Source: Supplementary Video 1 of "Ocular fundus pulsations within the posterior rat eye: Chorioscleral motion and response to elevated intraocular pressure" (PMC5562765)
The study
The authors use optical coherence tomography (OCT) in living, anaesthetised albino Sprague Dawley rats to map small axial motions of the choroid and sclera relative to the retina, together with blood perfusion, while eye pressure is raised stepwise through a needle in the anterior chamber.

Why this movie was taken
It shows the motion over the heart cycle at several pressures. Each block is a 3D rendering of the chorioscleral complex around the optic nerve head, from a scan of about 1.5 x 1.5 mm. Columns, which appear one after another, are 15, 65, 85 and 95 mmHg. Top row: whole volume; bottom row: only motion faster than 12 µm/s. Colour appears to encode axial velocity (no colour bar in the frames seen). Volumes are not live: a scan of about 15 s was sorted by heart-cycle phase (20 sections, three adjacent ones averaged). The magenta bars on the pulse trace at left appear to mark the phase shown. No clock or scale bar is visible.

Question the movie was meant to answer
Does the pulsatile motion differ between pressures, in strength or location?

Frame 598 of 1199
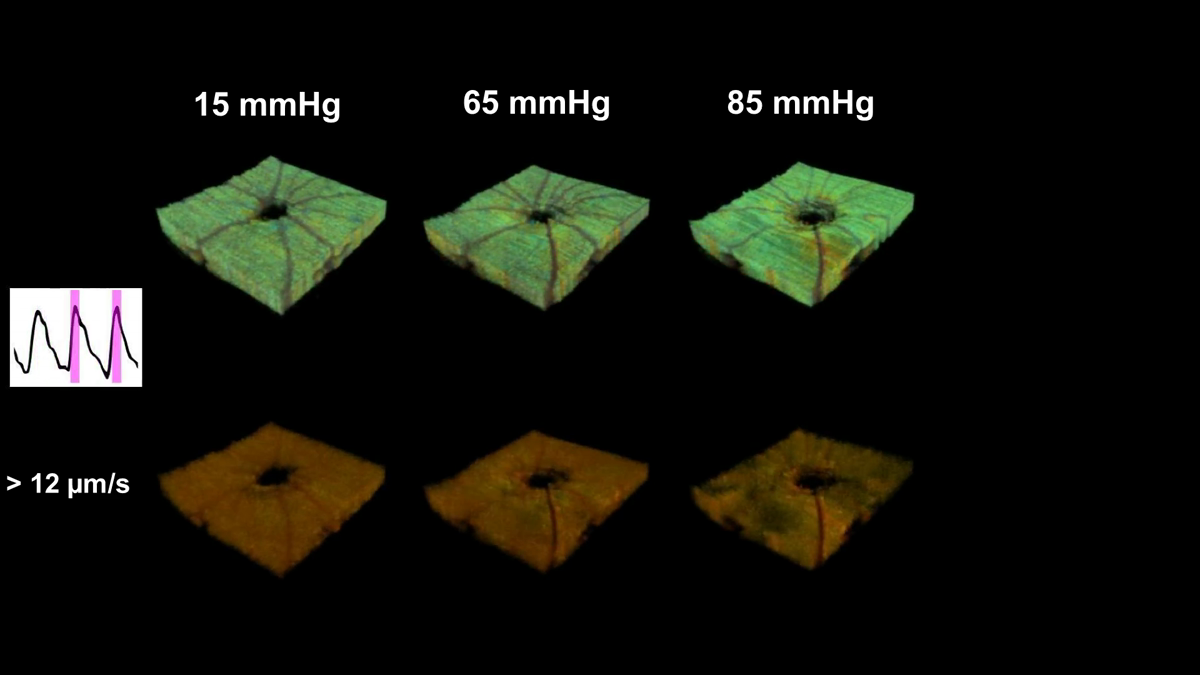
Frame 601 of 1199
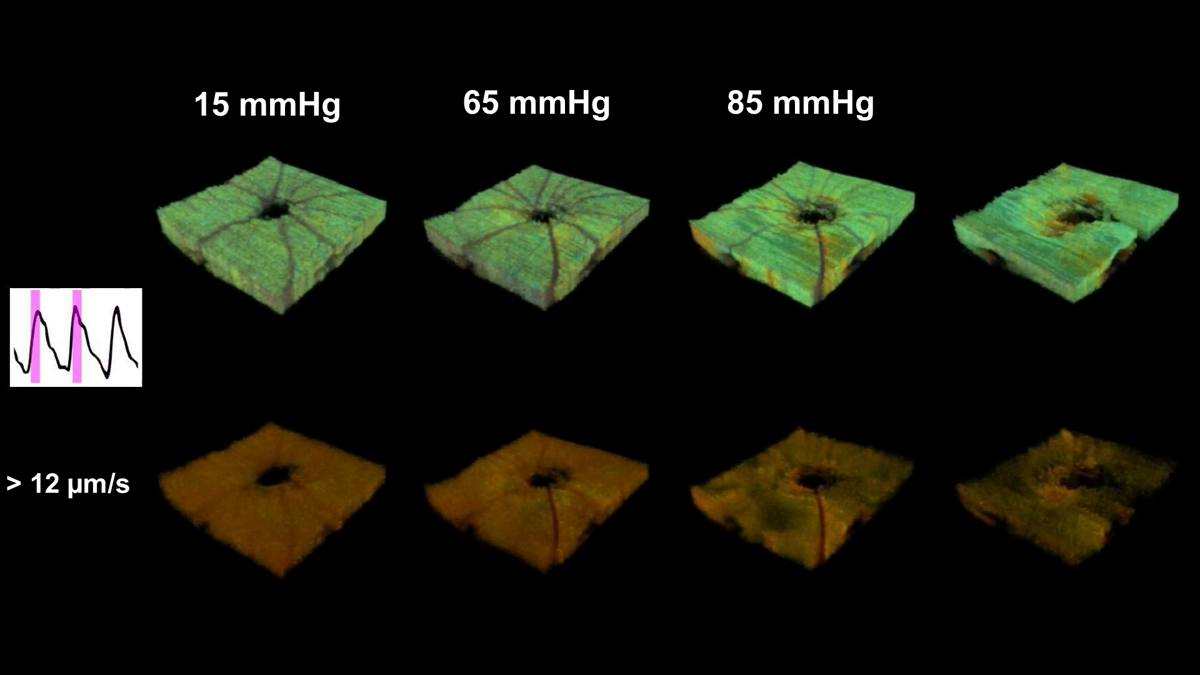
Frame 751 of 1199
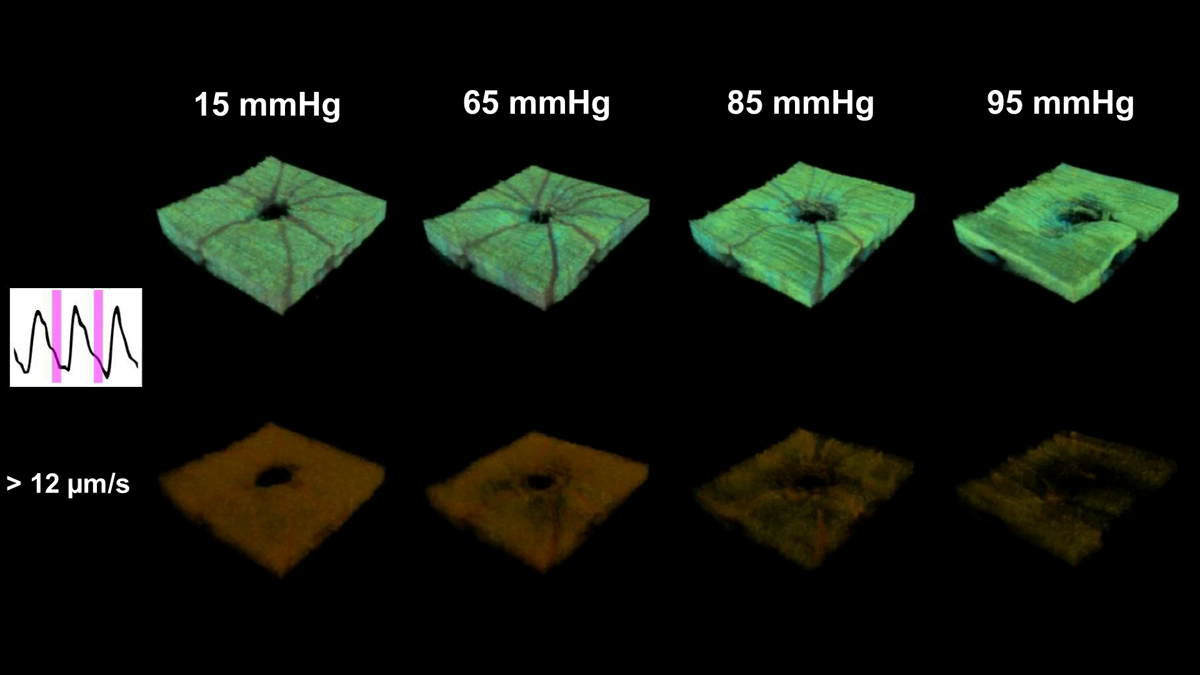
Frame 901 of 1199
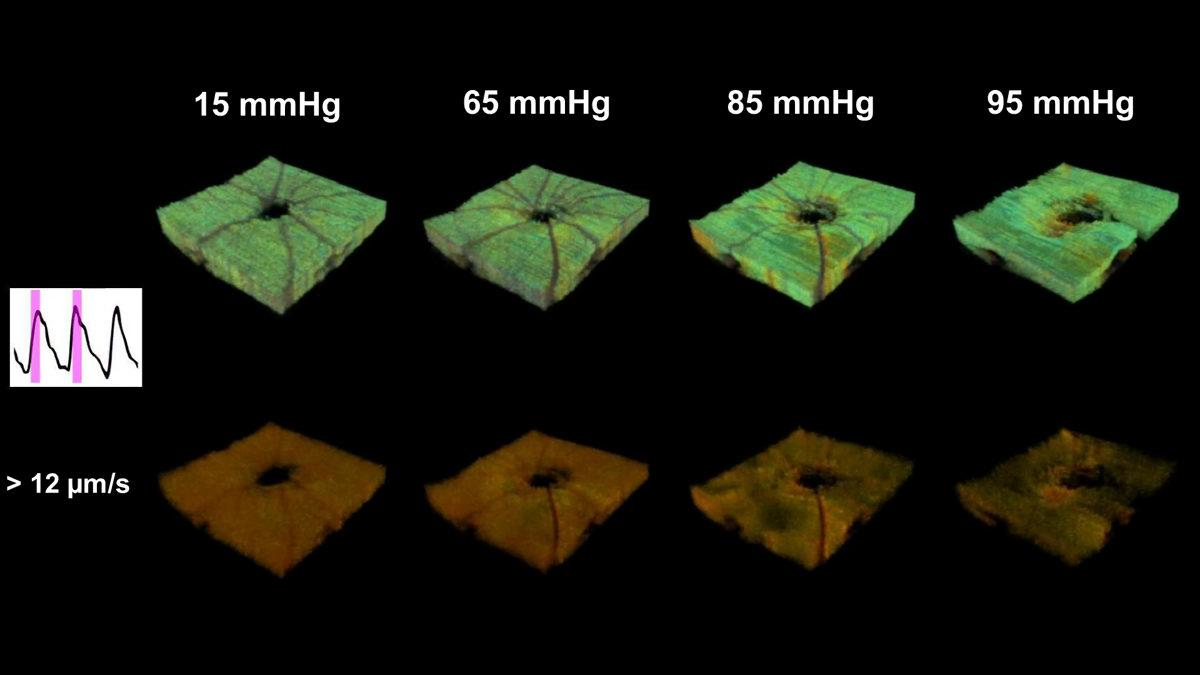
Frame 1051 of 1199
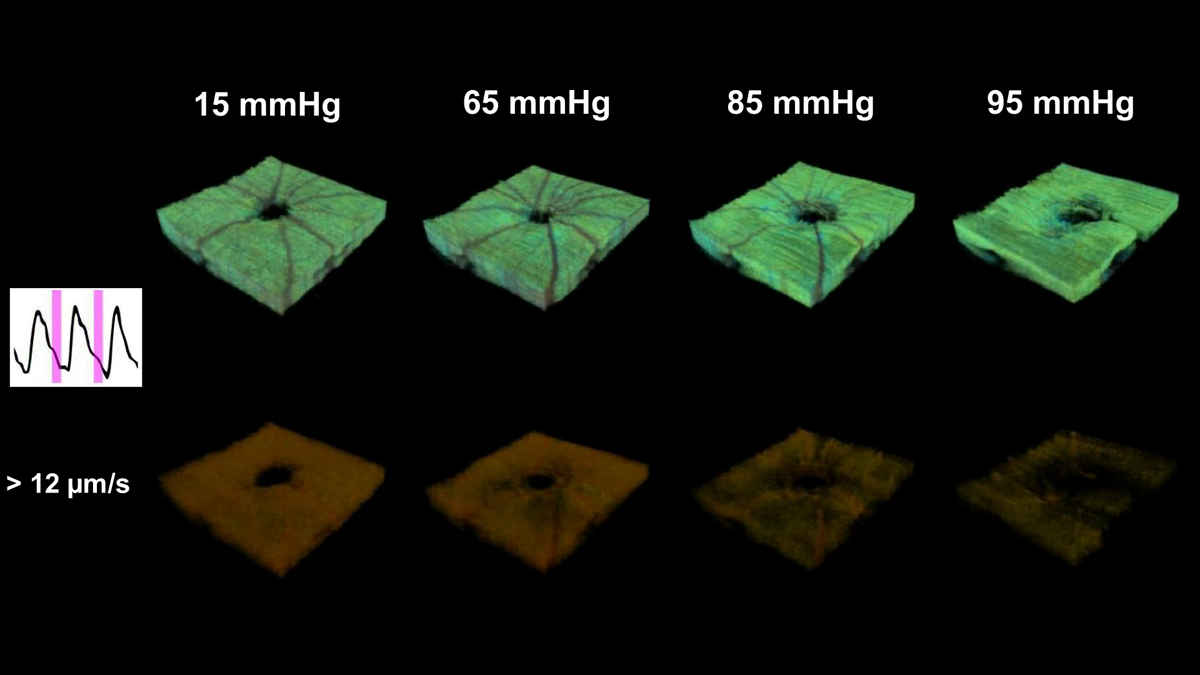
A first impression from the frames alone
Systolic displacement starts beside the large vessel shadow, before the nerve-head rim, and reaches the outer edge last. Seen: on the upstroke (887, 990, 1092) a patch next to the large vessel shadow already has the systolic velocity while part of the rim is still in its diastolic sense. The rim has followed by 1195, and the outer edge gains last (598 to 601) and fades last (403 to 441). Inference: separate choroidal territories could open in sequence as systolic pressure passes each one's opening pressure, so the first mover need not be the nearest to the nerve. Caveat: the steps are about one averaged phase, scan lines come from different beats, and the matching cycles are probably replays.

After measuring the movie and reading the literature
Apparent pulse order is mainly a baseline effect
In one rat eye at high pressure, tissue beside a large retinal vessel seems to start its heartbeat motion before the nerve-head rim, but at all four rim sites measured most of that lead arises because its colour rests nearer the zero line, leaving only about 4 to 9 milliseconds that this recording cannot securely attribute to blood flow.

As the arterial pulse arrives, tissue behind the retina moves relative to it. The reader saw this motion at 85 mmHg start beside the large vessel shadow, then at the nerve-head rim, then at the outer edge, and proposed choroidal territories opening in turn.

The cause cannot be tested here: there is no dye filling, no unaveraged section, no repeat scan and no turned scan axis, and this is one eye.

The colour order is there. But colour shows velocity, and the eye takes its change of sign as onset. In diastole the patch rests at -1.0 um/s, the left rim at -4.8. Tissue resting near zero crosses it sooner on the same upstroke. The patch leads four of four rim sites, by 1.24-1.78 sections of a 20-section beat. One common upstroke with each site's own baseline and peak predicts 1.20-1.52, which is 72-97% of it. The baselines are doubtful in themselves: mean velocity over the beat is +1.84 in the patch and -1.72 at the outer left, although a returning motion should average zero. Whether this is display, vessel signal, phase reference or real recoil is inference.

Some evidence goes the other way. Half-rise times, independent of baseline, still put the patch first in four of four, by 0.30-0.72 section (about 4-9 ms); removing cycle means leaves 0.58-0.91. On shared scan lines the patch leads beyond scan skew in 23 of 35 rows and trails in 10. The method recovers imposed delays of this size. Across all strongly moving pixels, baseline predicts zero crossing only weakly (r 0.33). I therefore limit the claim to these sites and allow a small true delay.

Outer left is about 1.4 sections later than baseline predicts, and lies on nearly the same scan line as earlier tissue. It is at the scan border, absent at 65 mmHg and unmeasurable at 95; a similar lag appears at 15. Weakly moving spots elsewhere on that face are as late, so 'outer edge last' is not clean. 'Fades last' fails: two other places decay later.

Sequential opening predicts that order appears only near arterial pressure. Instead the patch leads in 24 of 37 rows at 15 mmHg, 20 of 42 at 65, 23 of 35 at 85, 7 of 11 at 95. Repeated cycles are replays, and the second movie is another rat at normal pressure.

The paper plots two phases and names the active places, not their order. The nearest work is the group's mouse deformation maps and delayed flow peaks in human watershed zones.

Conclusion: a correctly seen colour order, mostly set by baseline, with a small unresolved remainder and no support for sequential opening.

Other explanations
(1) Territories opening in turn as systolic pressure passes each opening pressure (the reader's idea): about 5%. For: pulsation and choroidal flux fall and motion becomes local between 65 and 95 mmHg (Figs 3-5). Against: it predicts order only at high pressure, yet the patch leads beyond skew in 24 of 37 rows at 15 mmHg, similar to 23 of 35 at 85; onset maps correlate weakly between pressures (r 0.07-0.38). 
(2) Scan and gating timing as a partial cause: about 50%. For: one B-scan takes 6.2 ms, about 0.5 section across the field; fast-axis onset slope is -1.0, -1.3, -1.5 sections per field at 15, 65, 85; three sections are averaged. Against: slope reverses (+0.7) at 95; skew predicts only about 0.18 section between patch and rim columns and cannot produce the outer-left lag along one scan line. 
(3) Small true regional pulse delay, without sequential opening: about 20%. For: the same-sign remainder in 4 of 4 pairs and the outer-left lag. Against: at 65 mmHg the same-row lead is 20 of 42 rows with 22 reversed, and the corner lag is absent (16.5-17.1); one eye. 
(4) Onset following the slow scan, the reader's own refuter: not the main pattern at 85 mmHg (slope 0.6; within-row variance 0.44, between-row 0.21), but at 95 mmHg between-row variance is larger (0.23 against 0.13).

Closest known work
Nearest opened: PMC8884196 (passages), same group's 4D OCT in mice: time-gated en-face maps of choroidal pulsation and a stated propagation of tissue deformation waves in its movie. Differs: mouse, no pressure elevation and no regional onset order in the passages read. 
PMC13201649 (passages): human laser speckle; time to peak systolic flow delayed inside choroidal hypoperfusion/watershed zones (P = 0.028), which widen in diastole. Same idea of regional choroidal timing; differs in measuring flow, in humans, without raised eye pressure. 
PMC5562765 (source, opened): same data, locations and pressure dependence only. 
PMC13173542 (passages): review of laser Doppler holography, choroidal waveforms synchronous with but less pulsatile than retinal. 
PMC13487285: abstract only. 
Left as new: only an unexplained outer-left lag in one eye, at 85 mmHg and possibly 15.

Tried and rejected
The 12 bar positions were first used as phases, then replaced by 20 sections. Split-half correlation between cycles (0.97-0.99) dropped as evidence because cycles are replays. My first common-waveform control included the patch in its template; redone leave-one-out and with a rim-only template, similar for the patch (15.81 and 15.75). My earlier wording that the leftover lead is too short to resolve was too strong: imposed delays of 0.3-0.5 section are numerically recovered, but real data add averaging, gating and skew. Fundamental Fourier phase was too wrapped to use. Slow-scan ramp tested as whole explanation and rejected at 85 mmHg. Hue-to-velocity is approximate. 4 Hz comes from the uncannulated repeatability rats (228 bpm); the paper's spectral window assumes 350 bpm. Searches found no closer case.

